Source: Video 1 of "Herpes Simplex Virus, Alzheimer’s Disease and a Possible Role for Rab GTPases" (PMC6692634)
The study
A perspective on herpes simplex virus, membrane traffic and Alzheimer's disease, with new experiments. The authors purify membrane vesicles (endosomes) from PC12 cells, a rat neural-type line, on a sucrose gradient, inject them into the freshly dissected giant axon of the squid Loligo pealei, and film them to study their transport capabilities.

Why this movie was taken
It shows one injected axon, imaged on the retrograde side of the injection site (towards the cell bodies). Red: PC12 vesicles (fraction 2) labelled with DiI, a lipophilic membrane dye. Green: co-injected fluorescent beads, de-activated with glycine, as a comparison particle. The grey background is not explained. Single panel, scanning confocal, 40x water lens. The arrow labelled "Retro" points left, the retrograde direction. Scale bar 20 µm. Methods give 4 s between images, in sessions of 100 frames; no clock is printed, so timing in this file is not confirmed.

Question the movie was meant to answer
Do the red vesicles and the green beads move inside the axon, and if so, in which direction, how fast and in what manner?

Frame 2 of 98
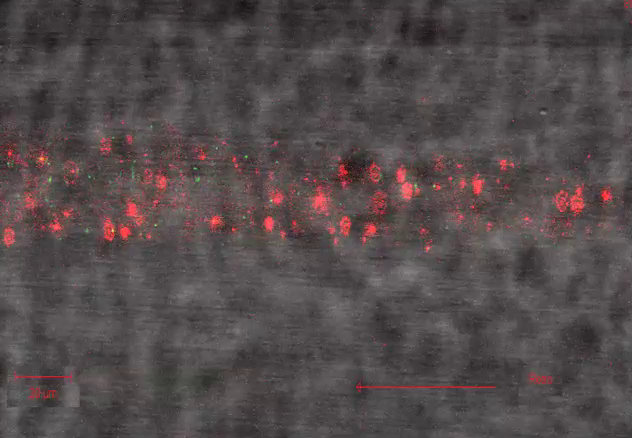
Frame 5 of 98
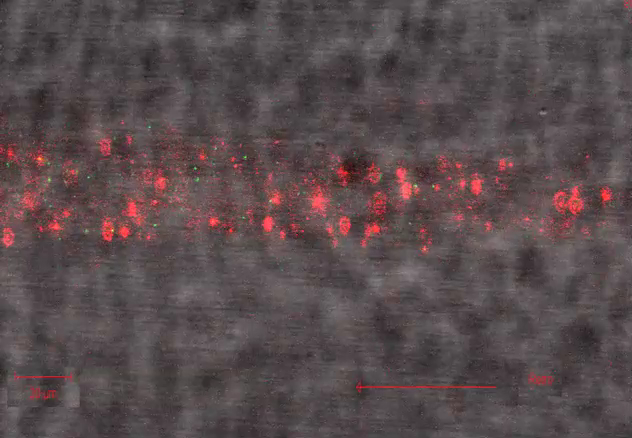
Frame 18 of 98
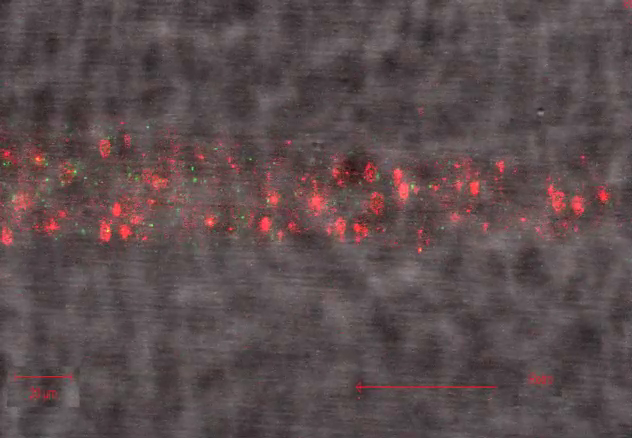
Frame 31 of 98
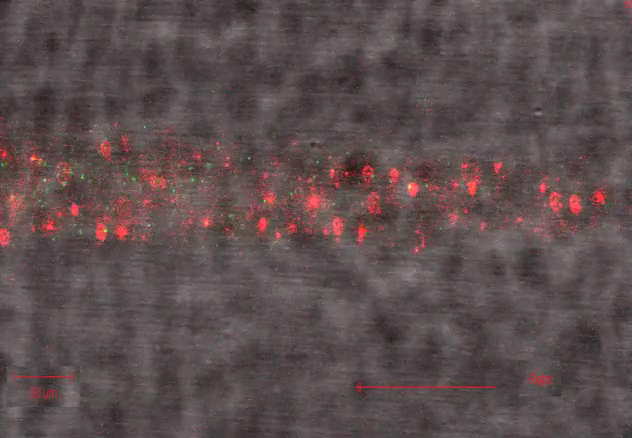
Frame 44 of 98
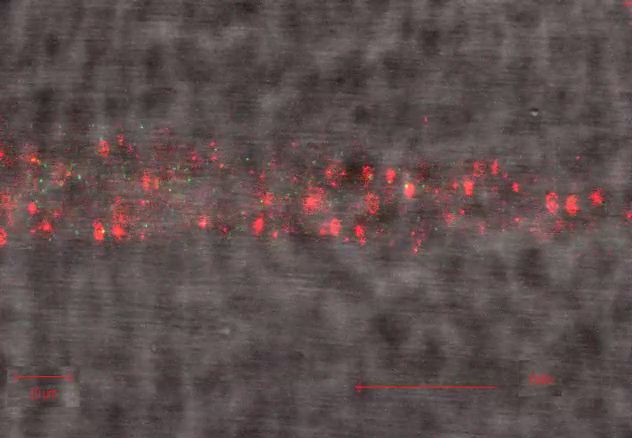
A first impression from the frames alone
A body creeps retrograde for several frames, then snaps further in the anterograde direction. Seen: between about frames 18 and 25 the larger body slides roughly 2-3 µm toward the cell bodies until it lies directly beside its partner, and the two look like one elongated object. By frame 28 it sits about 6 µm anterograde, past its starting place, over a bead that did not move. The partner stays put and shows no opposite recoil. The notes recorded the jump but not the retrograde creep before it. The body in the dark patch repeats the order later (slow retrograde creep, then a 3 µm anterograde jump). Inference: dynein may load an elastic tether or deform the neurofilament network until the attachment fails. Alternatively, opposing motors are in tug-of-war and kinesin wins suddenly. Landing beyond the start is harder to explain by simple recoil, and the still partner argues against the tether being the partner itself.

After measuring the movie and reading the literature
Membrane body creeps back, then jumps forward
In one squid giant axon, one injected membrane body crept about 2 µm toward the cell bodies and then, between two consecutive images, seems to have jumped about 6.5 µm the other way, while the bead and body beside it stayed put; the cause is untested.

What decides the cause cannot be tested here: there is no faster filming, z-stack or motor inhibition. What follows is one event in one body.

The observation holds. The larger body of a touching pair keeps a constant distance from a green bead until about frame 17, slides 2.1 µm toward the cell bodies, about twenty times the tracking noise, and stalls below its partner in frames 25-27. Between frames 27 and 28 it appears about 6.5 µm anterograde on the same line, 4.5 µm beyond its old rest. Bead, partner and other bodies do not move then. The bead is stationary only relative to a slow drift shared by most bodies. The creep is uneven; half of it is a single 1 µm step.

Several measurements weaken the story. The landing place already held a small red spot, within about one pixel; by area the chance of that is 1-2%, though larger if movement is confined to one line. The landed body is about 25% smaller. A focus swap or capture therefore stays open, although red summed over both sites is conserved to about 5% and neighbours keep focus. The pattern is not general: 2 of 8 tracks with a clear retrograde shift are followed by a return jump, and the partner's later shift is not. The second body, in the dark patch, moves back rather quickly, waits about 18 frames and jumps 3.0 µm, ending 0.9 µm past its start.

The likeliest cause is a short kinesin-driven reversal (about 42%). Steps this large are ordinary in the same preparation: 14 of 164 anterograde steps in Video 3. But 10 of those 14 belong to multi-frame runs, and this jump is isolated. Elastic recoil (about 25%) needs a tether already stretched before the creep, and neither bead nor spot was drawn toward the body.

The paper reports two-way, discontinuous transport but not this sequence; Figure 1 shows other vesicles and counts, and Figure 2 is diagrams. The nearest known result is tethered axonal endosomes that stall and jump back, with rare jumps in DiI-stained ones; vesicles with both motors also pause and reverse. No repeat was verified in the other movies: Video 2 is stated to be a crop of this one, and Video 3's flagged steps were not checked by eye. I judge it one clear example of a known kind, unusual in length and overshoot.

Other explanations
1. Elastic recoil after motor detachment, with a pre-stretched tether or an anterograde anchor (about 25%). For: stall then axial reversal matches published tethered endosomes; the jump is isolated; the second body returns to within 0.9 µm. Against: the jump is three times the creep; published jumps are mostly confined to under 2 µm; the bead and red spot were not drawn toward the body (spot-bead offset 4.5 to 5.4 px, slightly away).

2. Focus swap: a different body, perhaps the one seen dimly as the red spot, came into focus while the first left (about 15%). For: landing within about 1 px of an existing spot (1-2% by area); body about 25% smaller; no z. Against: loss and gain in the same interval; local red conserved to about 5%; neighbours keep focus.

3. Capture by, or fusion with, that red spot (about 12%; may combine with 1 or the motor run). For: the landing place and co-drift afterwards. Against: no bridge visible; overlap in projection looks the same.

4. Local network or fluid movement (about 4%). For: a dim object below the body seems to shift left with it. Against: bead and partner do not move.

5. Stage shift, splice or compression (about 2%): checks speak against it.

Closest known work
Nearest: PMC4674899 (opened in passages): retrograde axonal endosomes stall and then jump back when dyneins detach from an elastic tether; rare jumps are also reported in DiI-stained endosomes. Same: retrograde movement, stall, sudden axial anterograde jump. Different: cultured neurons at 150 fps, laser-induced tethering, jumps mostly confined to under 2 µm.

PMC10662051 (opened in passages): vesicles with dynein and kinesin-3 pause in tug-of-war and reverse without regulators. Same: pause then opposite run. Different: purified in vitro system.

PMC5954897 (search entry only): opposing motors on phagosomes in an optical trap.

PMC6692634 (source): two-way transport, not this event.

Left as new: one example in an injected squid axon, with a jump of about 6.5 µm that overshoots the start by 4.5 µm and ends on an existing red spot.

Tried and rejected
Stage drift or jump, splice, key-frame artefact: rejected. Partner, bead or red spot as a compliant anchor: none was drawn toward the body. A fragment left at the old site: a dim object was already visible below the body before the jump, so fission is not needed. Focus swap: not excluded; raised after the landing-coincidence test. A general creep-then-jump pattern: not supported, at most 2 of 8 tracks with a retrograde shift, and the partner's shift had no return. Step detector control: it recovers the visible retrograde run at y about 208 and both clear jumps; main movie 39 retrograde and 7 anterograde steps, Video 3 164 anterograde and 13 retrograde. Video 2 registration gave inconsistent positions (correlation about 0.5), so the crop relation rests on the supplement.

